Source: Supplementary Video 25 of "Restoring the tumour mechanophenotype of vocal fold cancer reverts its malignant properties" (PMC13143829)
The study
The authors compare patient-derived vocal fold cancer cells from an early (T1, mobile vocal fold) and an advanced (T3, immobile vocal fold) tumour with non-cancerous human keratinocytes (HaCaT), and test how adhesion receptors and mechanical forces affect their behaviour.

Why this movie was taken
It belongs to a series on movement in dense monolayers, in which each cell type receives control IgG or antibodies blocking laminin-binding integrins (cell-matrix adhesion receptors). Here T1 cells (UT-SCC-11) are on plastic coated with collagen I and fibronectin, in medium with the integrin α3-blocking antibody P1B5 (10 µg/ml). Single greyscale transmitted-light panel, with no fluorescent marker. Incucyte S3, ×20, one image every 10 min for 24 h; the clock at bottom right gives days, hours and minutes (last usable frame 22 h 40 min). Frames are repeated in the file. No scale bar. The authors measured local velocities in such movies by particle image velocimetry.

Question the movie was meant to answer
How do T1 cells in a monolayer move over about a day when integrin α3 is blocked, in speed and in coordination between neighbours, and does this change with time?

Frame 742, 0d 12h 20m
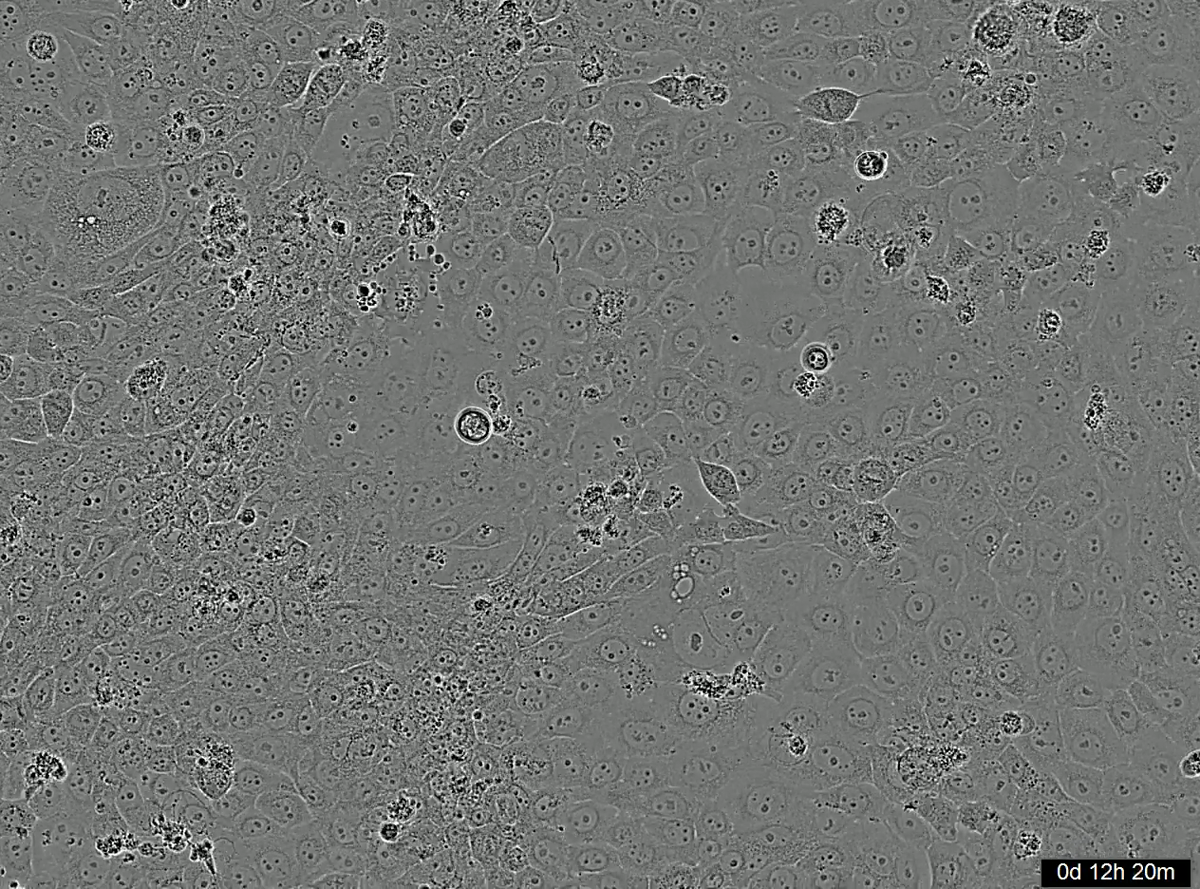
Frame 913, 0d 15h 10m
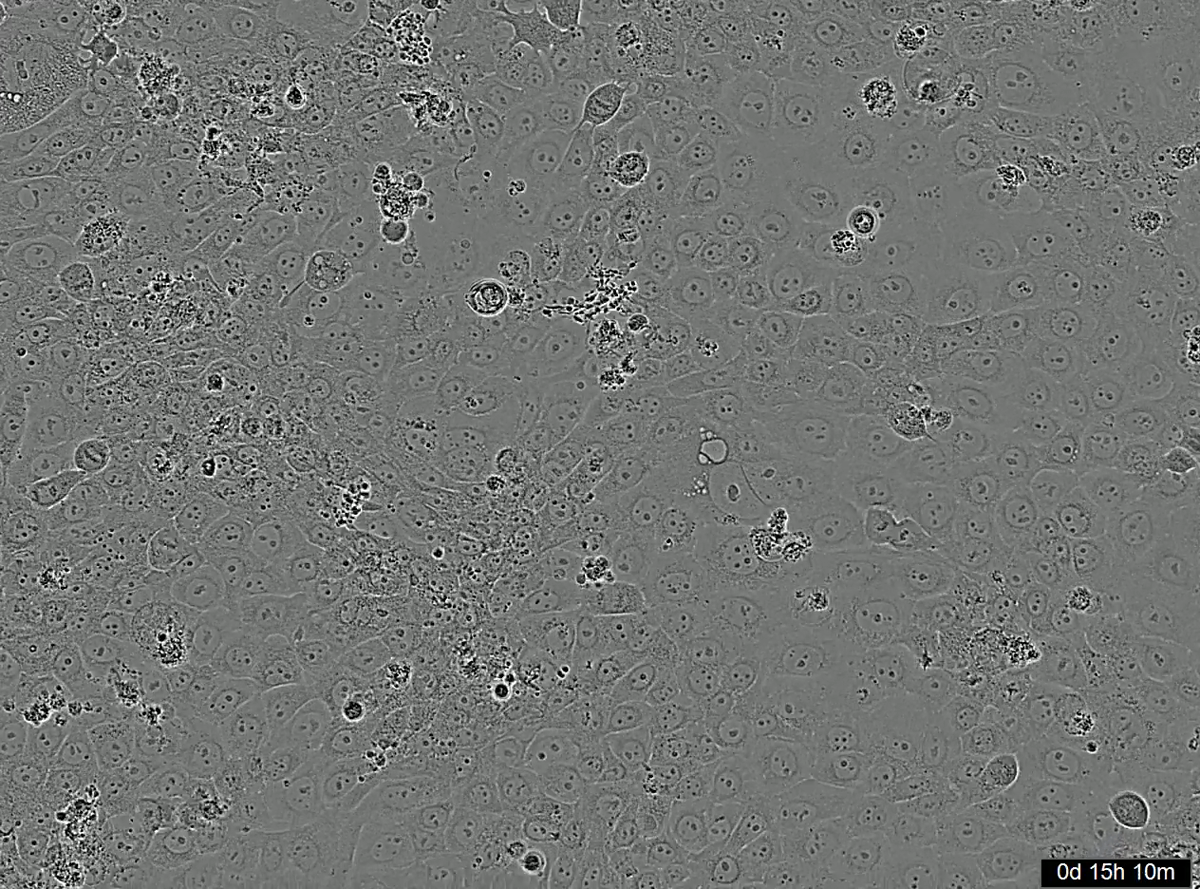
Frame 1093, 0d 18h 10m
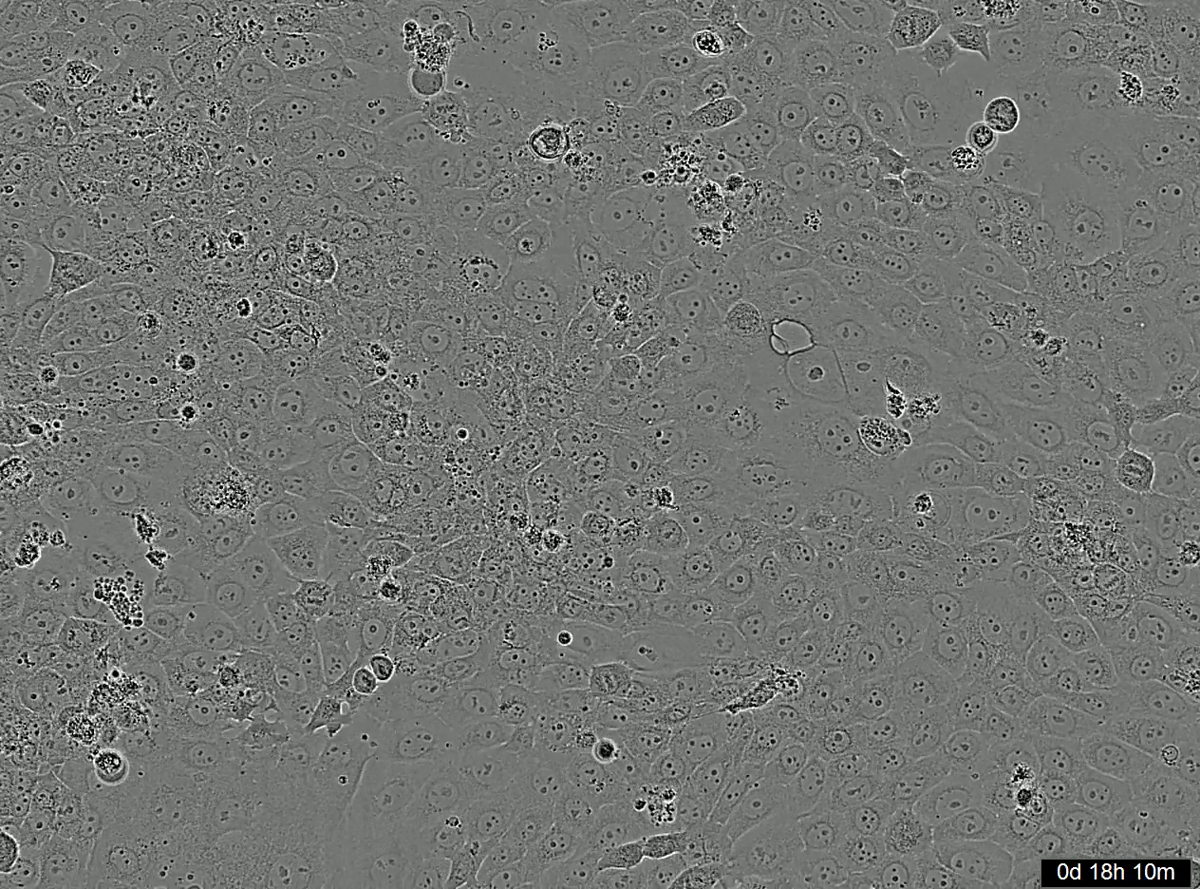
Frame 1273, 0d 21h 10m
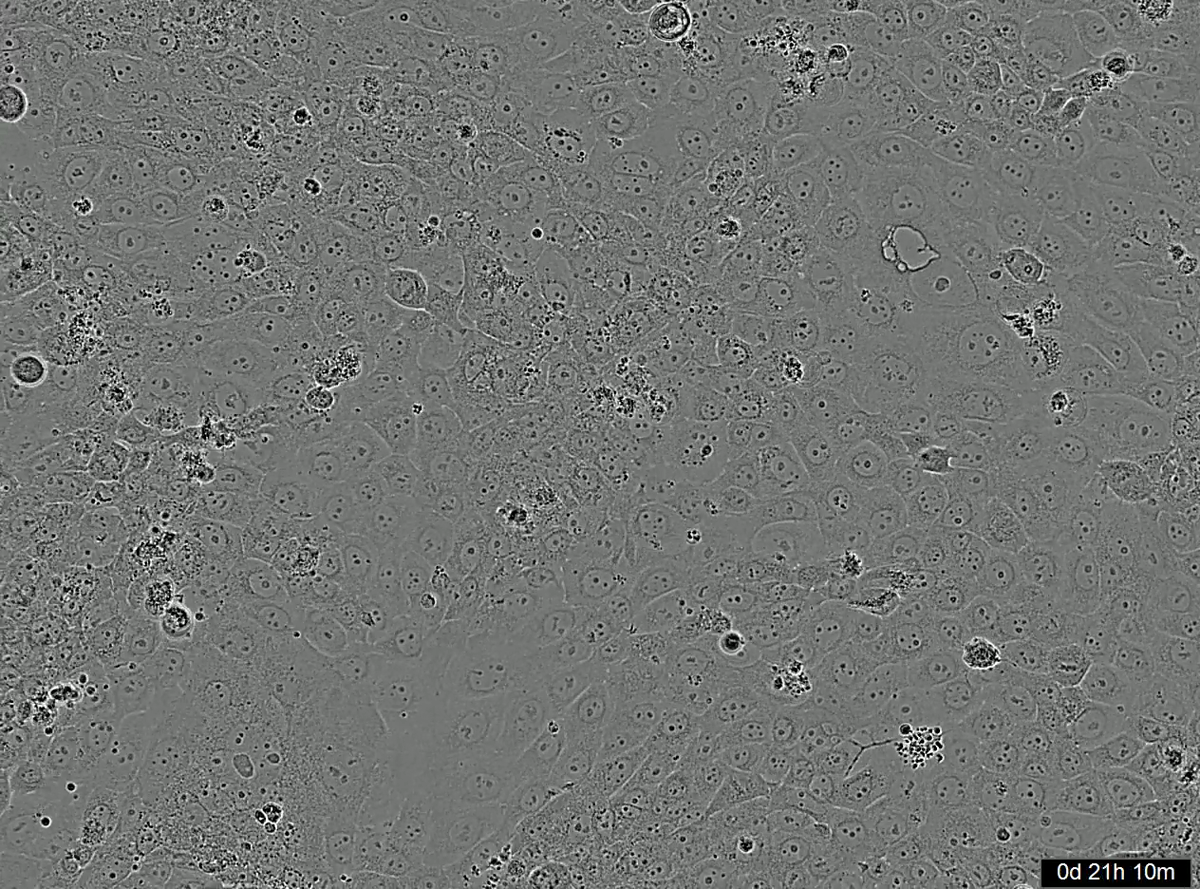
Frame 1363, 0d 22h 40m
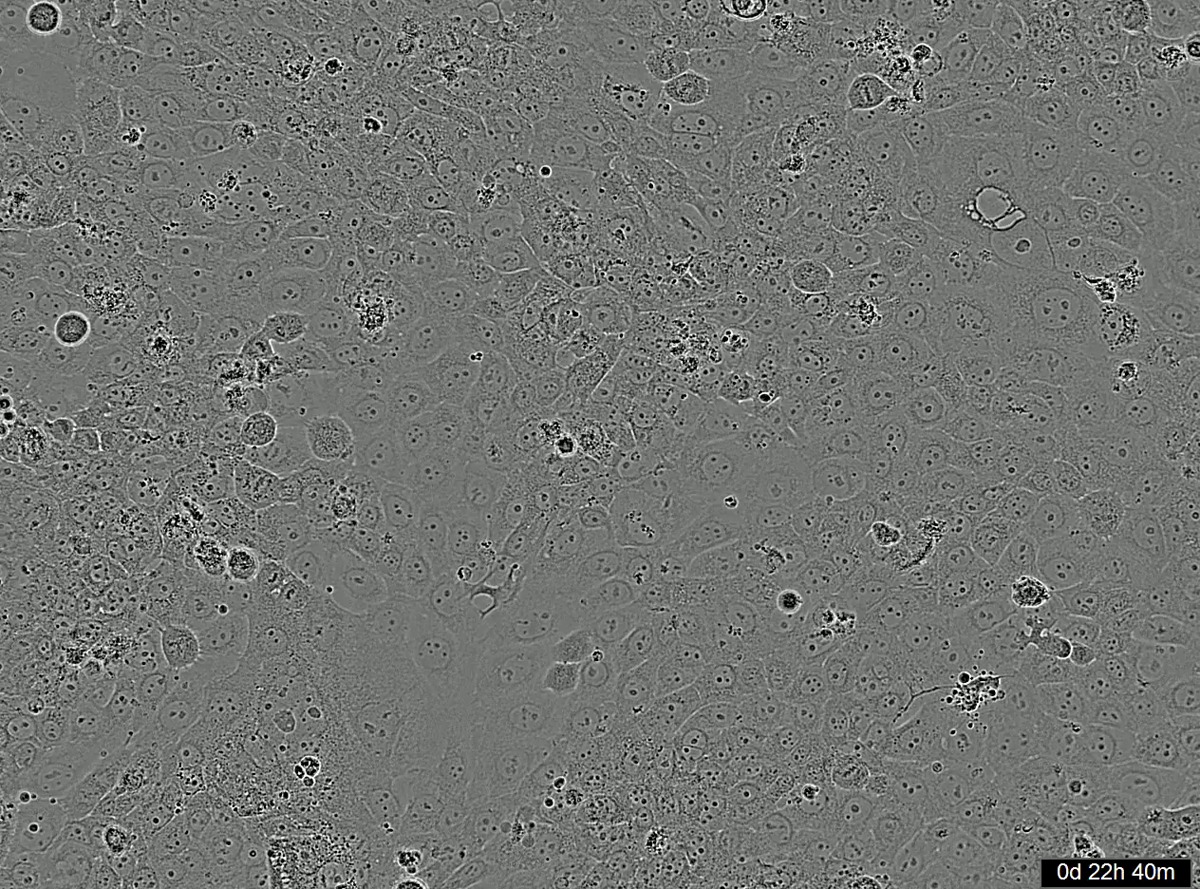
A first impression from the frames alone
A giant-cell compartment coarsens from a vesicle cluster, then shrinks while a new crop of vesicles lines its rim. Seen: at 13h 30m–15h 10m several small bright-rimmed vesicles lie on two sides of a larger one. By about 16h 10m the separate group has gone while the main compartment grows. It becomes large and scalloped near 20h, and by 21h 10m–22h 40m it is smaller with a row of small vesicles along one side. Inference: vesicles fuse into one vacuole that later re-buds or empties, close to the nucleus of a probably polyploid cell. Macropinosome fusion, a methuosis-like state or a swollen endolysosome are candidates. A hole through a thin cell (a transcellular opening) is the main alternative, because the outline is angular at its largest. The background does not mention vacuoles.

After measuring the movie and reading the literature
Fluid compartment swells, then divides into smaller ones
In one giant cancer cell, a clear, apparently fluid-filled compartment swelled for hours and then divided into smaller ones with little loss of total area, while two other groups of droplets faded where they lay.

The tests that would say what this compartment is (fluid tracer, membrane and organelle dyes, z-stack) cannot be run here, so its identity and cause stay inferred. What follows rests on one giant cell in one movie.

Phase-clear droplets lie near a very large nucleus from about 6h10. The coarsening is real: the largest compartment of the cluster grows from 153 px² at 8h40 to 423 at 15h10 and 1295 at 20h00. From 13h10 to 16h10 the summed area is nearly flat while the largest gains 73%, as redistribution would give, though a stricter threshold shows some increase. After that the sum doubles, so fluid is probably gained.

Two parts of the first reader's inference need correcting. The separate lower-left vesicles are not seen to join the main compartment; they shrink and fade in place between 14h50 and 16h10, as another vacuole did between 7h10 and 8h30. And the late shrinkage is mainly division. One septum grows in and by 22h00 cuts off a 261 px² band, and an existing side lobe breaks up twice, giving the new row of vesicles. The largest falls 39% but the sum only 4-8%, depending on threshold. Projected area is not volume, and segmentation failed at a few time points.

An intracellular vacuole is the best account, about 60%. From 15h on the compartment stays 40-52 px from the nucleolus while both cross the field; earlier it lay farther off. Unequal movement across the sheet argues against pure stage drift, without excluding some. A fluid cleft between membranes remains a serious rival, about 30%: the outline is angular and the septum closes like a zip.

Phase-clear compartments of some kind occur in three of five other movies (T1 anti-β1, T3 anti-α3, T1 anti-α3α6), and none was recognised in T1 IgG or anti-α6. Growth, a ring of small vesicles and then shrinkage to nothing was seen in one of five, with β1 blocked; a dividing septum in none. With one field per condition, a role for integrin blocking cannot be judged.

The paper's searched text does not mention vacuoles, and Fig. 3 and Extended Data Fig. 4 show motion, junctions and spheroids. The nearest paper opened, on methuosis, shows coalescing and dissipating vacuoles after a drug; giant vacuoles also form in detached cells, and ripening and collapse are modelled for inverse blebs. What remains new is a single example of division at nearly constant summed area: a new case of a known kind.

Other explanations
1. Fluid pocket between two membranes (cell-cell or cell-substrate microlumen), about 30%. For: angular outline, septum closing like a zip with tiny vesicles along it, fading in place, nuclei lying against it. Against: it keeps company with a moving nucleus from 15h on, which makes a pocket pinned to the plastic unlikely if the flow is real. Decisive test not possible here.
2. Hole through or between cells, about 7%. For: angular outline; interior only about 8-11 grey levels above background at its largest. Against: continuous growth from round droplets and over 12 h duration. The Incucyte image is high-pass-like, so grey level cannot settle this; comparison with bare plastic was not run.
3. Artefact of optics or splicing, under 2%: continuous changes in sharp 10-min frames.
4. Methuosis-type death, about 1-2%: nucleus intact to 22h40; no cell loss seen.

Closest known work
Nearest, opened in passages: PMC3118192, phase-lucent macropinosomes in glioblastoma coalesce into large vacuoles after a drug; with a related compound at low dose most dissipate by 24 h. Same: coalescence and loss in phase contrast. Differs: drug, whole-cell vacuolation, often lethal. Left as new: the division of one large compartment by a septum and lobe break-up with little loss of summed 2D area, seen once.
PMC11542918 (opened in passages): many-to-one coarsening into a giant vacuole; differs: detached mammary cells, disrupted actin.
PMC9944300 (opened in passages): model of giant vacuoles as inverse blebs, ripening and collapse; differs: pressure-driven endothelium, minutes.
PMC10656516 (opened in passages): membrane blisters that fuse, collapse, heal or bud; same as the cleft rival; differs: lipid vesicles.
Not opened, search results only: PMC8445475, PMC4490354.

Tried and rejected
- Lower-left group fusing into the main compartment: not seen; it fades in place.
- Emptying as main cause of the late shrinkage: summed area falls only 4-8%.
- Stage drift as sole cause of the motion: disfavoured by unequal block displacements, not excluded as a part.
- Automatic counts as a treatment comparison: main 39 hits, IgG 9, α6 8, α3α6 14, β1 16, T3 α3 28; many are nuclei or debris on viewing, in one field each. No treatment effect claimed.
- Growth series from 7h10: withdrawn, because the largest object then was a different vacuole.

